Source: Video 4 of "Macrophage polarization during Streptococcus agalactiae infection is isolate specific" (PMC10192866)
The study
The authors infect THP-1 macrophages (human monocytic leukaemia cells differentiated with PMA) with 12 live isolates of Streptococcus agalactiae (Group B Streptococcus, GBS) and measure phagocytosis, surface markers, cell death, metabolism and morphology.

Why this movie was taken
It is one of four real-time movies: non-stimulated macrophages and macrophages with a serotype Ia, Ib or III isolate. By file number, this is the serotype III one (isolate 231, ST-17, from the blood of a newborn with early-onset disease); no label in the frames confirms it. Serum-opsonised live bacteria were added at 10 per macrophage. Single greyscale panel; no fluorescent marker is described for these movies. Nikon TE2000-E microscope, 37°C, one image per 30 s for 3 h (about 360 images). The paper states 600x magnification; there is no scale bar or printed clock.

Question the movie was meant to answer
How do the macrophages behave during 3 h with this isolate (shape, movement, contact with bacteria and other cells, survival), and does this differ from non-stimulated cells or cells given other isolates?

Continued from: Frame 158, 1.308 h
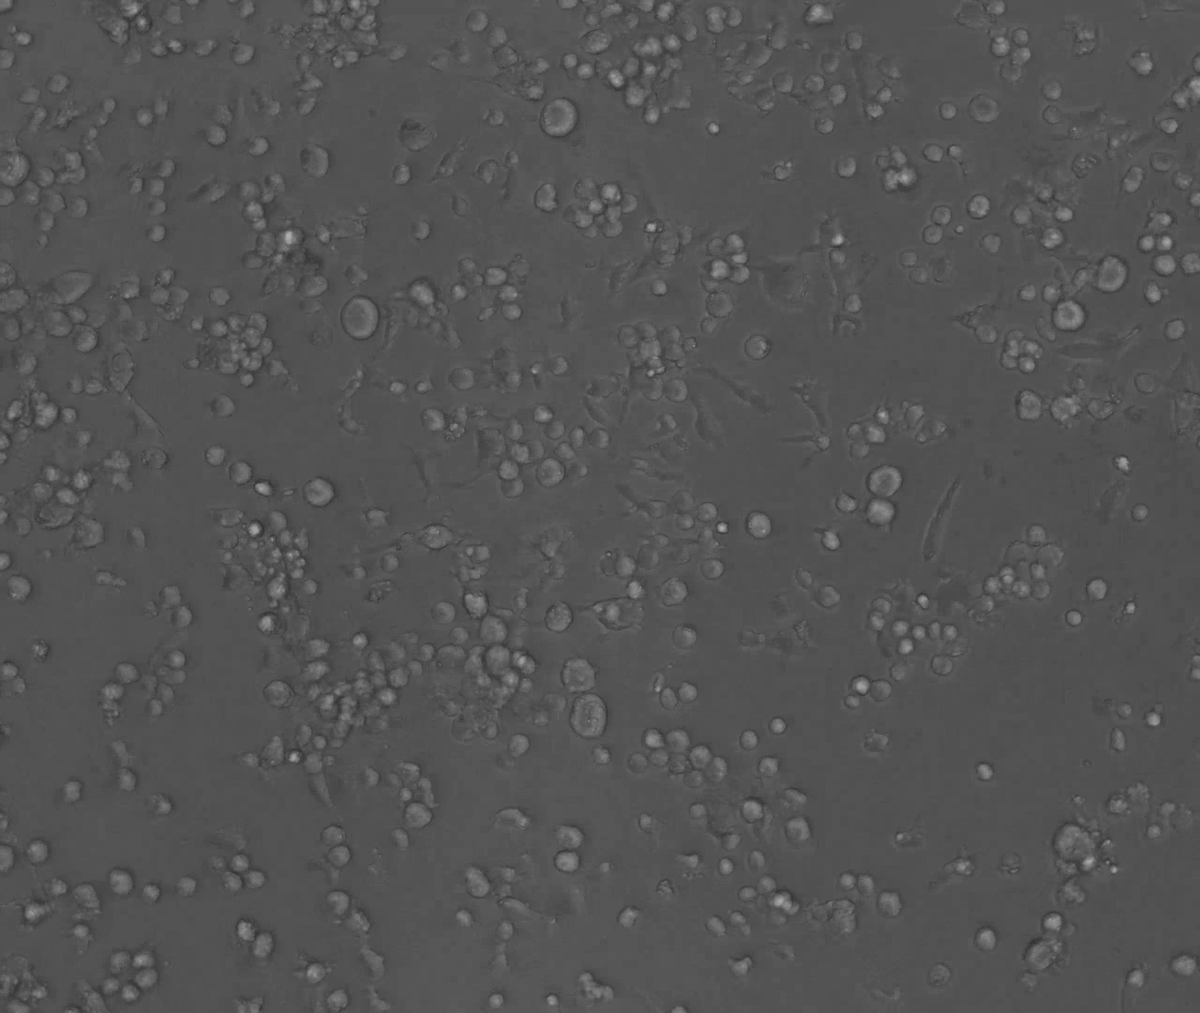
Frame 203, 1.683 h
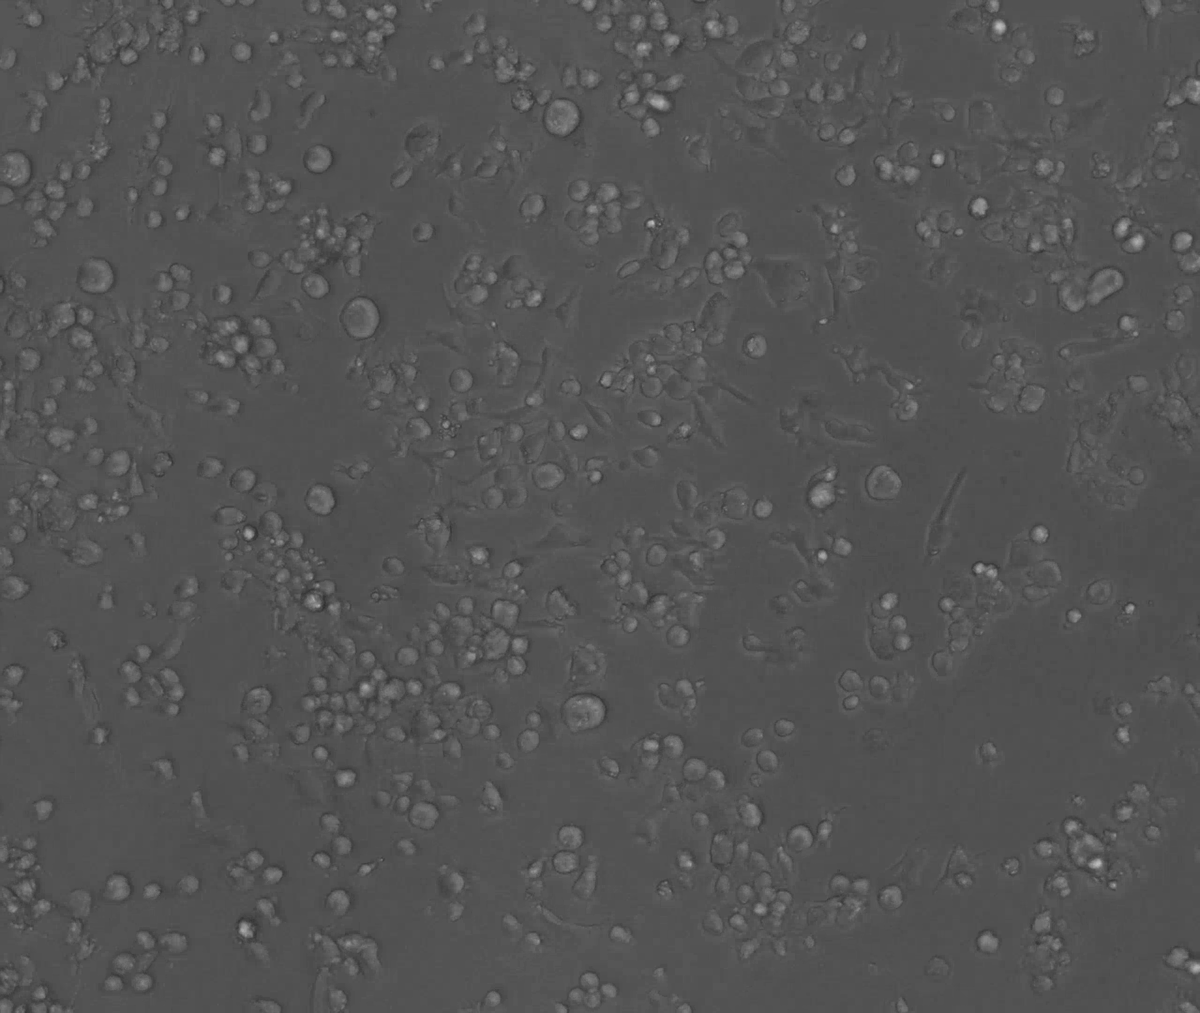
The macrophages are now breaking contacts as well as making them, so clustering is reversible. Beside the slender spindle, the lower cell of the docked large pair turns angular, then parts from its partner over about 15 minutes, against a small neighbour. It ends refractile and mottled with small bodies at its edge, so the recovery noted earlier did not last. Blebbing is possible, as is ruffling with attached cells. Near the upper right cluster, two large round cells meet by about 1.5 h. One then lengthens, but a boundary persists, so fusion is not shown.

The granular cell that had settled against a round neighbour there moves away and apparently flattens into a ragged, faint sheet. Its earlier spreading and contraction favour renewed adhesion over collapse, though lysis cannot be excluded. The spindle narrows at one end while staying anchored, probably repolarising.

Most cells remain intact. Bacteria and uptake are still unresolved, so no GBS effect is established.

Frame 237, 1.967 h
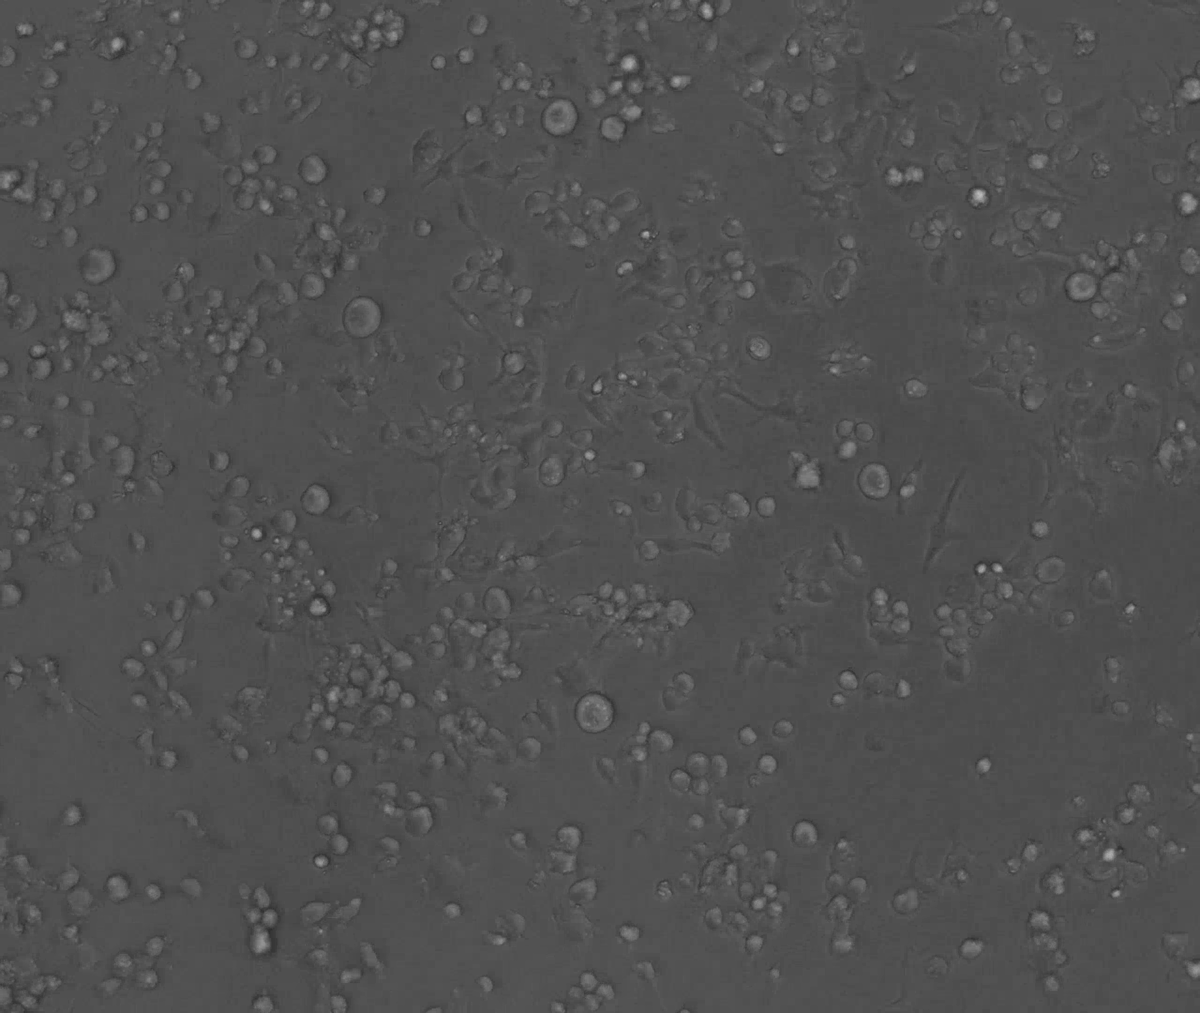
The macrophages are still changing shape reversibly, and some cells are separating at their contacts. The large cell that had lengthened against its partner near the upper right cluster rounds again within about 5 minutes. By 1.825 h one of the pair has a sharp rim while the other looks flatter and small round cells gather against it; the boundary between them persists, which argues against fusion.

Left of the slender spindle, a flat, elongated body resolves into two rounded lobes by about 1.78 h. This is two macrophages retracting, not division: two separate round cells had lain at this spot and flattened against each other only minutes before. They spread and rounded together within about 8 minutes, so neighbours can change adhesion in step. The spindle itself puts out a third foot, then draws most of it back while staying anchored, so protrusion and adhesion still work there.

The mottled cell near the spindle becomes angular, which favours ruffling or respreading over terminal blebbing. The ragged sheet near the upper right cluster grows fainter and stringier, through thinning or possibly lysis. Bacterial uptake and any GBS effect remain unresolved.

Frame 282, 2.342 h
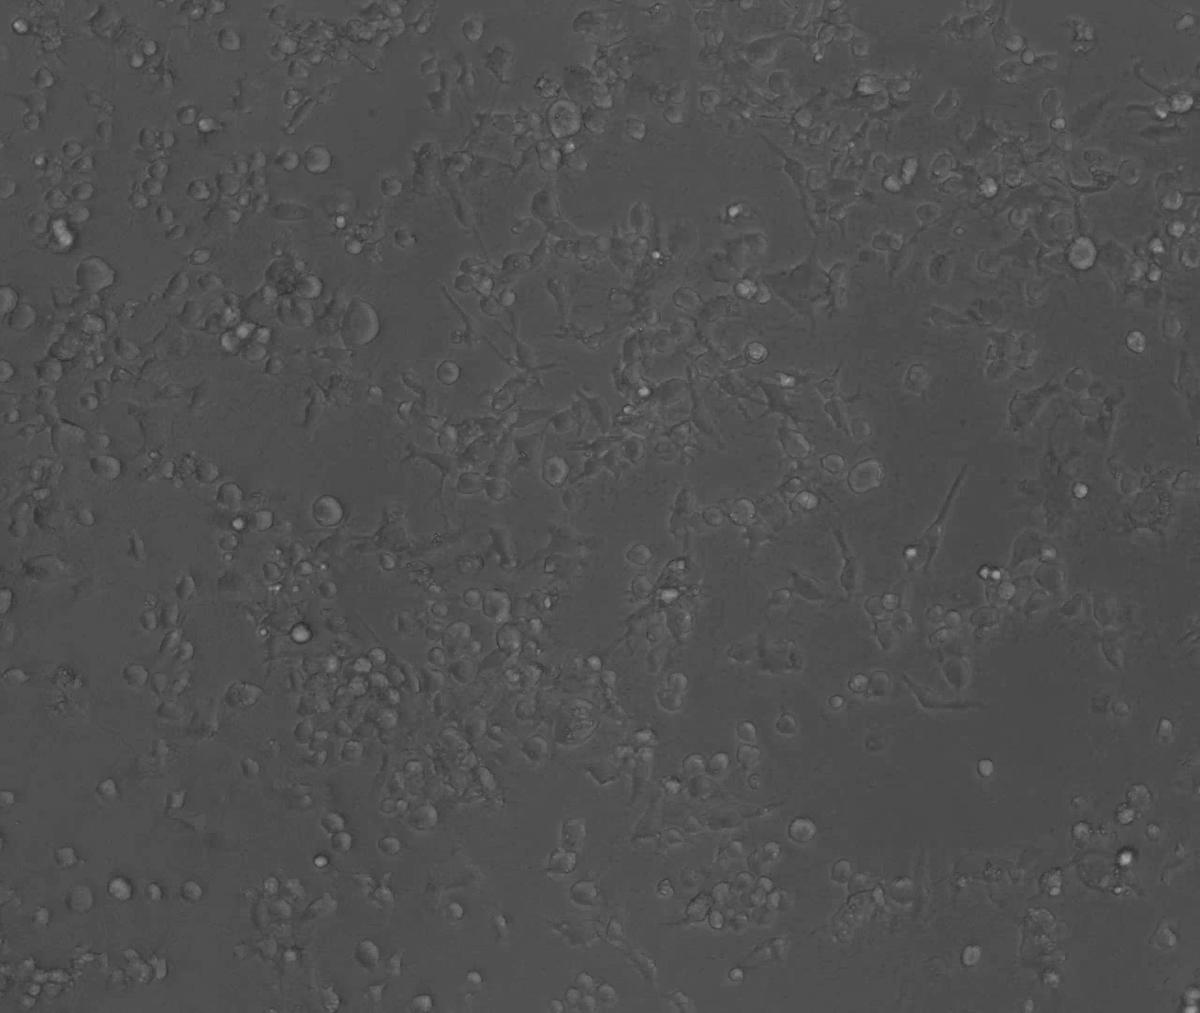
The macrophages have not changed as suddenly as the view suggests. More of them appear spread, with angular bodies and branching processes through the centre and upper right, but most of this appears within a single nominal 30 s step at about 2.317 h, in every region at once. Cells do not remodel in such unison, so a shift of focus toward the substrate is probably showing processes that were already there. The large vesicle-filled cell loses its clean rim and shows its vesicles at that same step, so flattening or lysis need not be invoked.

Slower changes are more secure. The mottled cell near the spindle becomes smoother and less refractile by 2.15 h, then elongates and flattens while sliding off its neighbours by about 2.25 h. It is therefore respreading, probably by protrusion and new adhesion, and was not dying. At the upper right, one large cell stays round while small neighbours regroup and partly disperse, so those contacts are loose. A ragged, granular patch below has persisted since about 2.15 h and could be a thin cell or remnants of a lysed one.

The spindle remains anchored, with a small round cell now at its side. Uptake of GBS and any toxin effect remain unresolved.

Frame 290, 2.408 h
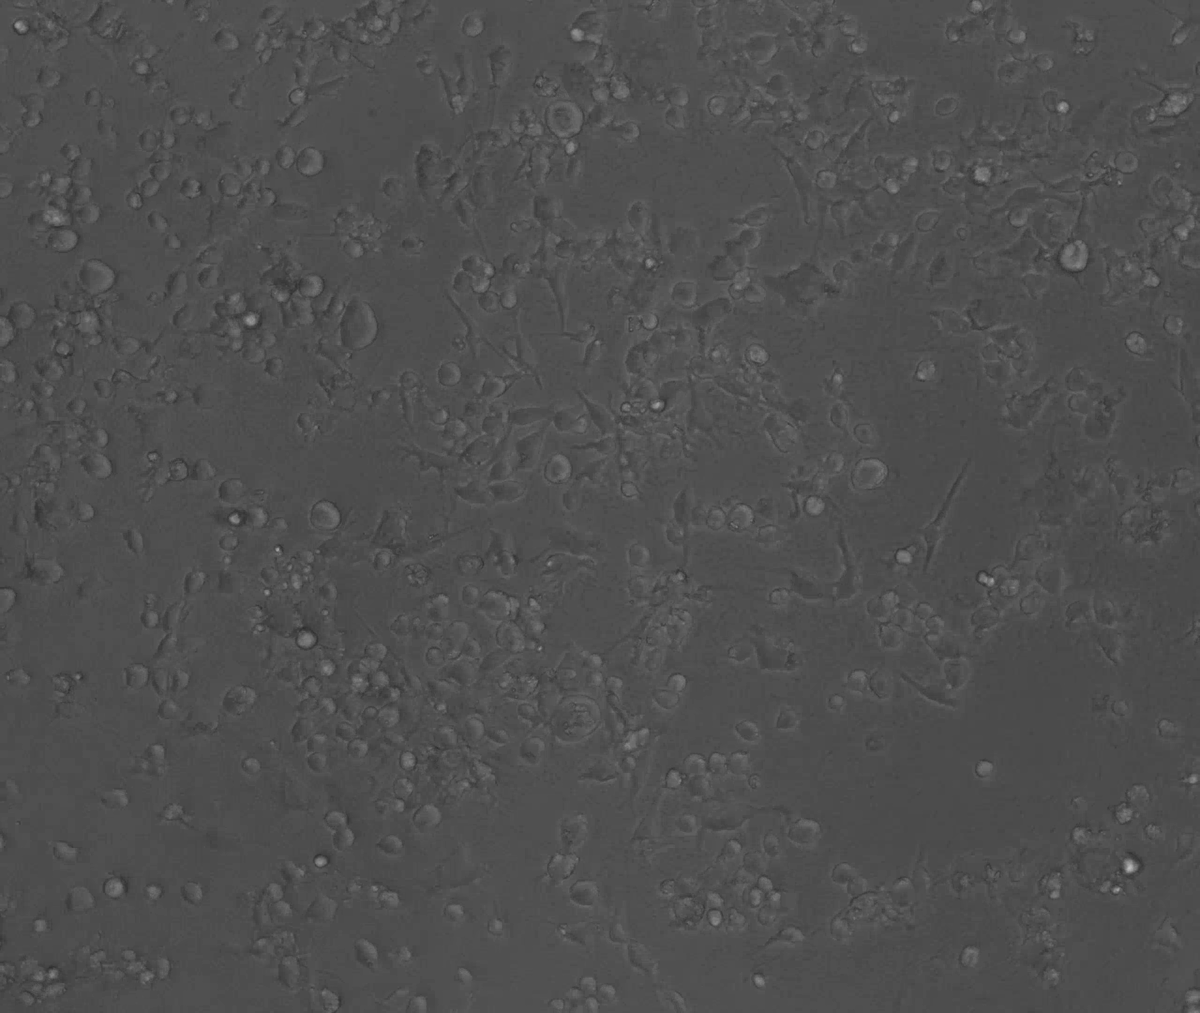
Individual macrophages are switching between spread and rounded states within minutes, in opposite directions at the same time. Above the slender spindle, an isolated flat cell draws in its thin margin, becomes irregular by about 2.375 h and is compact and refractile by 2.400 h. Adhesion release with rising cortical tension probably drives this. Farther right, a small refractile round cell turns irregular at about 2.36 h, pales over the next 2 minutes, and by 2.400 h has given way to a faint, broader, wrinkled patch at the same spot. It has therefore flattened or collapsed in place; lifting away would not leave this patch. A lysed cell and a thinly spread one would look alike here.

To the left of the spindle, an elongated cell and its angular neighbour come together into a continuous curved outline by about 2.375 h. Extending processes probably made the contact, but fusion is not shown.

The large vesicle-filled cell again has a rounded rim, which also argues against its lysis. The spindle and many branched cells stay attached, so adhesion is not failing generally. Uptake and any GBS-specific effect remain unresolved.

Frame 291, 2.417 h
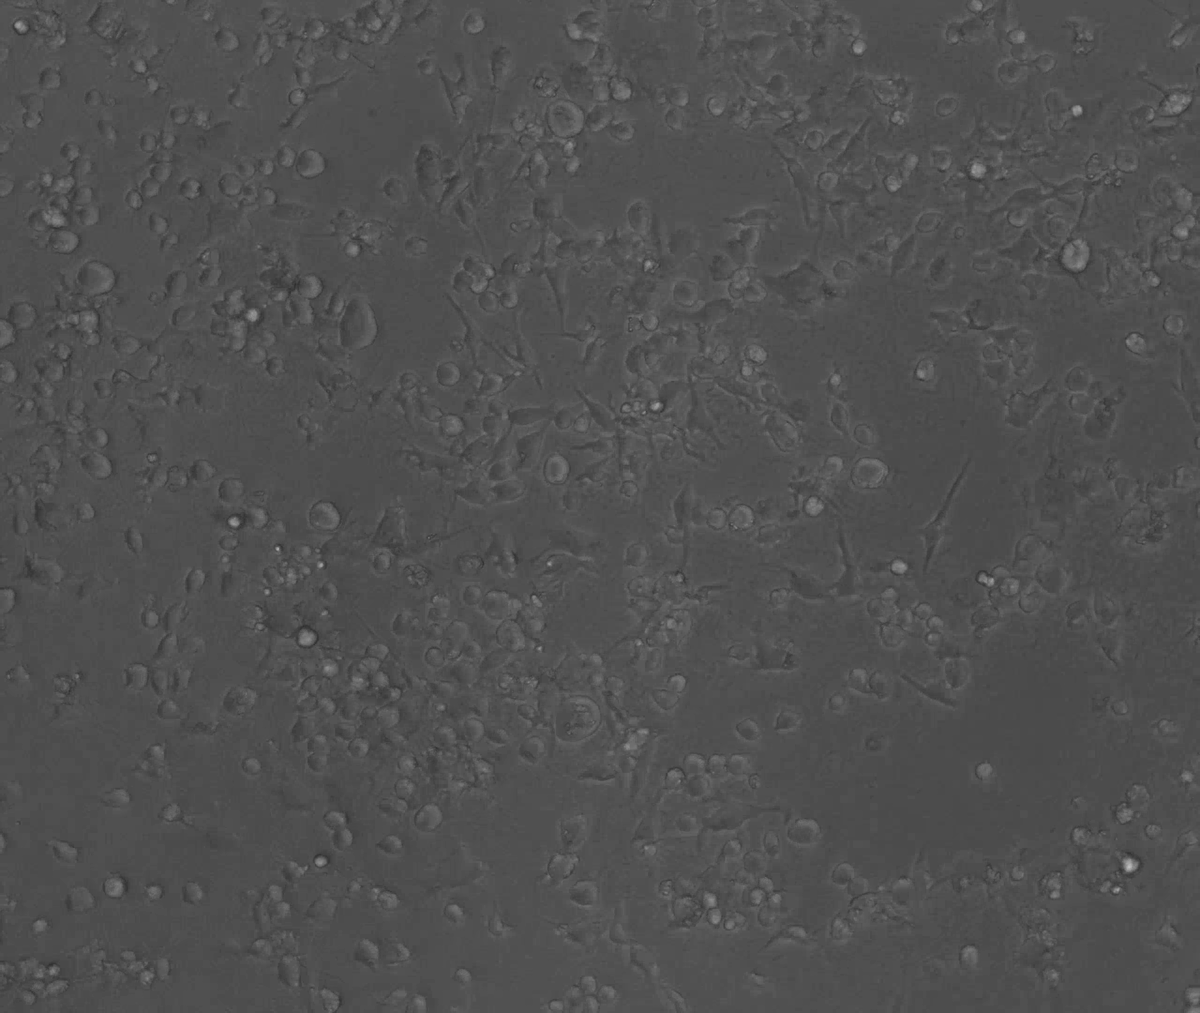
The small, rounded cells move while the spread macrophages mostly hold their positions. The round cell beside the slender spindle shifts about two-thirds of its diameter and leaves a clearer gap, so that contact is weak. It has stepped away from the spindle in each of the last few frames, with short, dark processes reaching from it toward the spindle at first and now on its leading side. Steady movement in one direction along a process fits crawling, or being pulled, better than rolling or fluid movement, although this would be fast for a macrophage if the nominal 30 s is right. At the upper right, another small refractile cell moves sideways by about its own diameter; no process is resolved there, so rolling remains possible.

The isolated cell above the spindle stays compact, so its recent retraction has lasted at least this long. A refractile body now stands out at one edge, which could be a bleb or an attached particle. The curved cell outline left of the spindle and the large bright, tethered cell also persist. Many spread edges look sharper together, which is better explained by focus than by new spreading. Lysis and GBS uptake remain unresolved.

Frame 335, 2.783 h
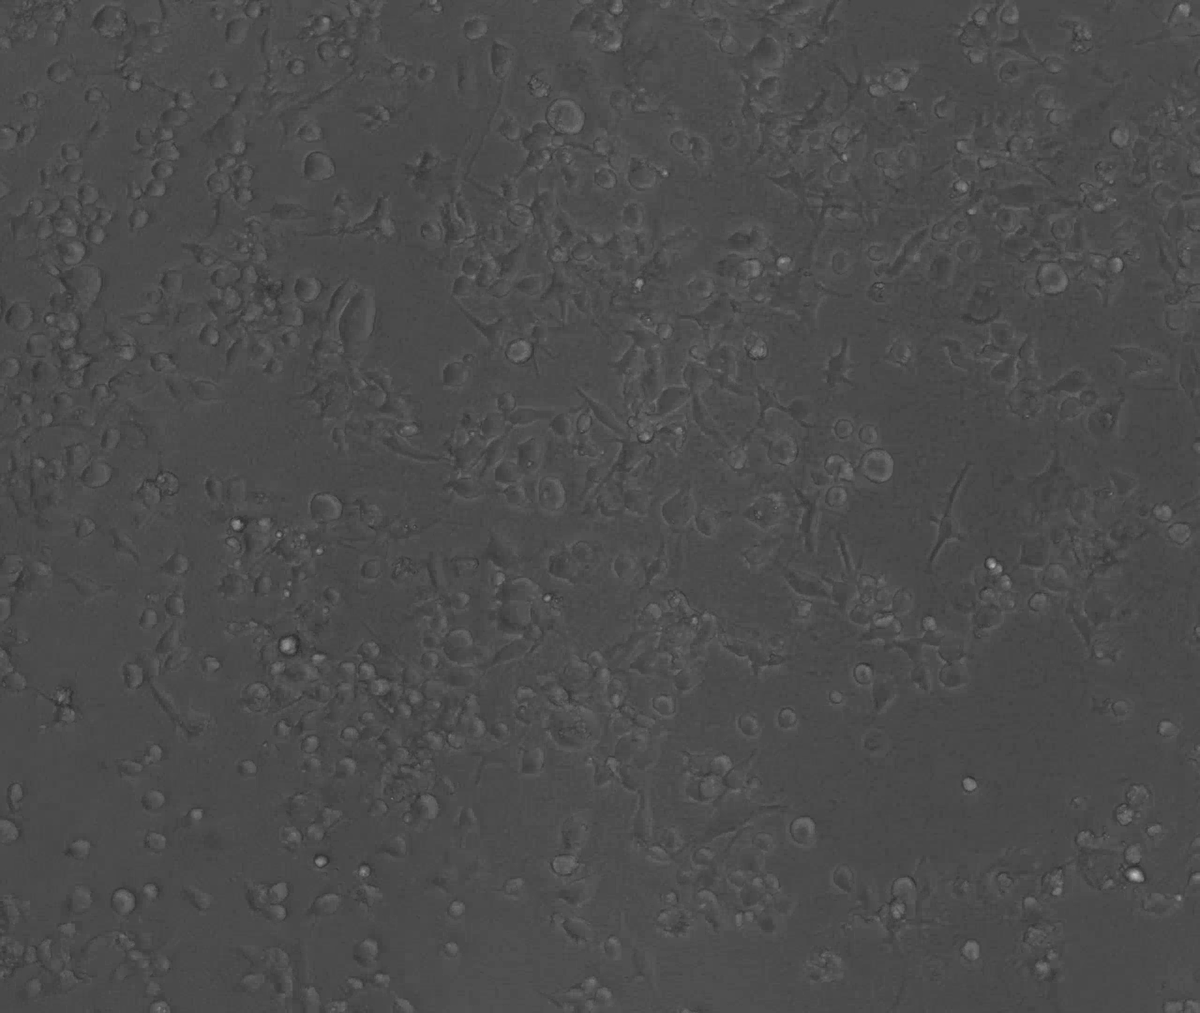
Several compact macrophages are now respreading, so rounding here is often a reversible release of adhesion rather than a route to death. The isolated cell above the spindle stays rounded until about 2.72 h, then becomes angular with a thin margin. To its right, a small refractile cell flattens into a pointed, polygonal form by 2.60 h and keeps it. Left of the spindle, a dark, flat cell puts out a fan of short arms by about 2.54 h and then a long foot, while a bright round cell resting against it dims but stays round. Actin protrusion and new adhesions would explain the first of these.

The large cell beside the spindle does the reverse, regaining a smooth, sharp rim by 2.60 h. The small round cell that left the spindle's side reaches a nearby cluster by about 2.47 h and joins it, so it was migrating between contacts. The spindle stays anchored.

Fine specks are more evident in the cell-free gaps, and their pattern now changes from frame to frame. The unstimulated movie's gaps stay clean, whereas chains of bacteria spread there with the serotype Ib isolate. Loose, multiplying GBS are therefore likely here too, though focus and image compression add texture. Uptake remains unresolved.

